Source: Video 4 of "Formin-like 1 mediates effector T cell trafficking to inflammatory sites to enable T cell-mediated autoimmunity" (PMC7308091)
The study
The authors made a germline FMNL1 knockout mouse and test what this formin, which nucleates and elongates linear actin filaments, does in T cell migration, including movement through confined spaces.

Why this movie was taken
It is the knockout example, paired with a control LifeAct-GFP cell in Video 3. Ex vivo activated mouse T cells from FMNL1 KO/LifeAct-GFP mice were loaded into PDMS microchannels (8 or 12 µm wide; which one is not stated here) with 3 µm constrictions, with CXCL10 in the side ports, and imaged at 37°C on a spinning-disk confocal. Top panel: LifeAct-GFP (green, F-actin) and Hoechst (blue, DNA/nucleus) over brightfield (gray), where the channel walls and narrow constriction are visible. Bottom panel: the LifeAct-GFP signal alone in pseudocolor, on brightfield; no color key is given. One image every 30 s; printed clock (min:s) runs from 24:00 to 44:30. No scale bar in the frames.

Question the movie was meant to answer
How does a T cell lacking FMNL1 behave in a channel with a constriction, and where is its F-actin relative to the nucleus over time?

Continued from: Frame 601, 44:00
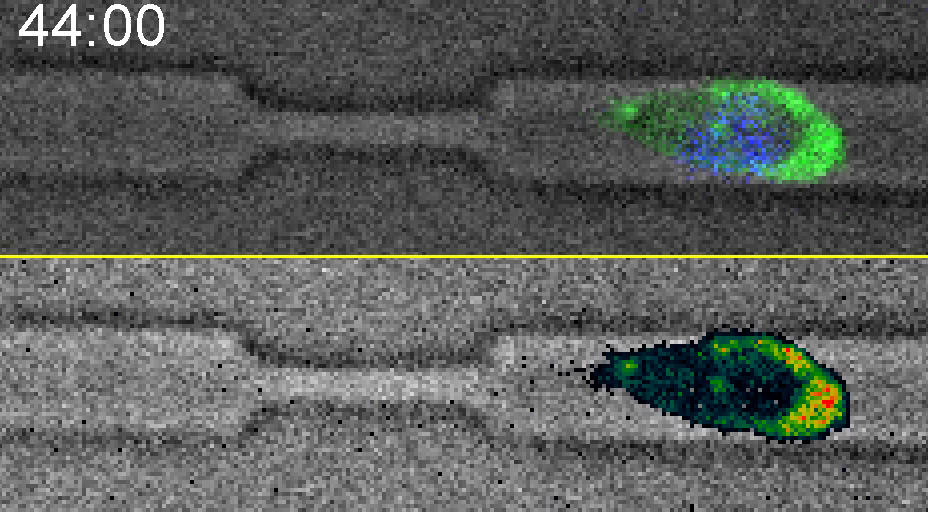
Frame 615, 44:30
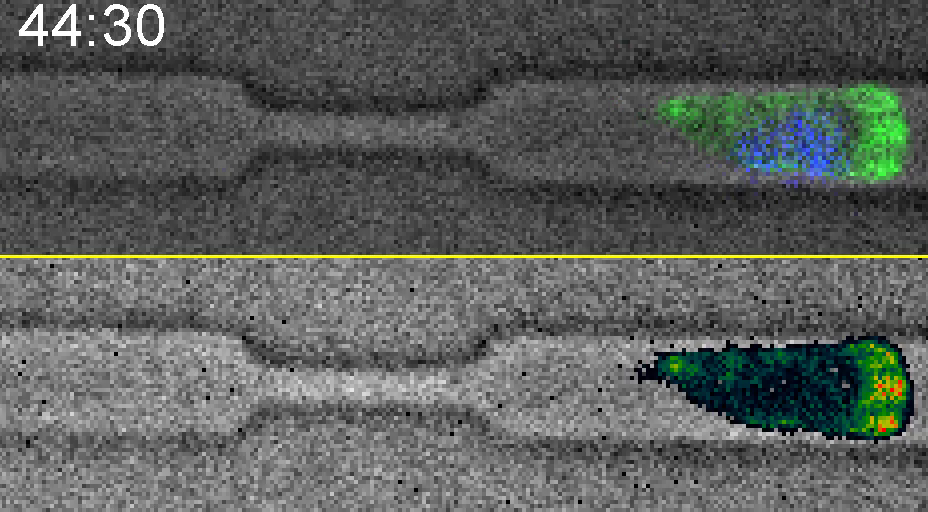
The knockout cell ends the movie in a coordinated surge away from the constriction. Taking the gap as 3 µm, the front and nucleus each advance roughly 4 to 5 µm in 30 s and the tail about 3 to 4 µm, so protrusion, nuclear transport and rear retraction are coupled in the open channel without FMNL1.

The leading edge squares off into a blunt cap spanning the channel, with LifeAct-GFP in several hot spots along it. The F-actin band beside the nucleus has largely faded, leaving only weak patches there, so that cortex probably disassembled as polymerisation concentrated at the front. The small F-actin focus travels with the tail, perhaps a contracted uropod cortex, but no band forms behind the nucleus.

Over this movie, the cell could protrude, repolarise and crawl, but never got its nucleus through the gap. That fits a role for FMNL1 in nuclear passage, though one cell cannot establish it; comparison with controls and more knockout cells is needed.

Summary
A confined T cell moves by assembling F-actin at its front while its rear retracts and its stiff nucleus follows. This FMNL1 knockout cell crawls to the constriction behind an F-actin-rich front (24:00 to 26:00) and pushes a lobe packed with LifeAct-GFP into the gap by 26:30. By 27:30 the nucleus has a narrow beak in the gap. Front and beak then slip back and re-advance together twice, and by 30:30 the nucleus is at its most stretched while its bulk stays in the funnel. By 33:30 the beak has withdrawn in steps and the nucleus is rounder, probably as push or pull weakened. A rear spur (34:00) and a stronger rear F-actin crescent (35:30) come and go, and the protrusion regrows in the gap at 36:00 to 36:30. From 37:00 a new front forms on the far side, competes with the old one, and wins by 39:30. The cell then crawls away until 44:30, its nucleus following the F-actin and its tail clearing the mouth by 43:00. Myosin is unlabelled, so the contribution of contraction remains inferred.

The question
The movie answers clearly for this cell. Without FMNL1 it enters the constriction with its front (26:30), squeezes its nucleus in less than halfway (27:30 to 30:30), fails to pass it (33:30), and reverses out (37:00 to 44:30). F-actin lies mostly ahead of the nucleus in the direction of travel, with weaker patches beside it. Behind the nucleus there are only diffuse signal, transient patches and arcs, and a brief crescent (35:30), until a new front forms there for retreat. The paired control cell in Video 3 goes from the mouth to the far side in about 1.5 min, with strong LifeAct-GFP just behind its nucleus as it squeezes. Whether FMNL1 loss causes the difference cannot come from two cells, and attempts before 24:00 are unseen; the same group reports that this rear actin is mostly absent and passage impaired in FMNL1-deficient T cells [PMC11486666].

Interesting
1. The two ends compete before reversal: a rear spur and crescent fade (34:00 to 36:00), then F-actin alternates between fronts from 37:00 to 39:30. Limited actin regulators or membrane tension could link them. The seesaw is clear, its mechanism a guess. Imaging a tension probe and active Rac, and locally activating Rac at one end, would test this.

2. The nucleus advances and slips with the front in each stroke to 30:30, but does not clearly follow the front's re-extension by 32:30. Front pulling or pressure may therefore be insufficient without sustained rear force. I am confident of the motions, less of their cause: in dendritic cells passage depends on Arp2/3-built actin around the nucleus and not on myosin II [PMC4796365]. Lamin A/C depletion, a myosin reporter with inhibition, and FMNL1 re-expression would separate nuclear stiffness from missing force.

3. The leading edge splits and heals both on approach (24:30 to 25:30) and on retreat (43:30 to 44:00), and the Video 3 control front also splits into two lobes at 37:30. This may be a routine cycle of front remodelling independent of FMNL1, though the events are few. Faster imaging in wider channels, with and without Arp2/3 inhibition, would show whether walls or branched actin set it.

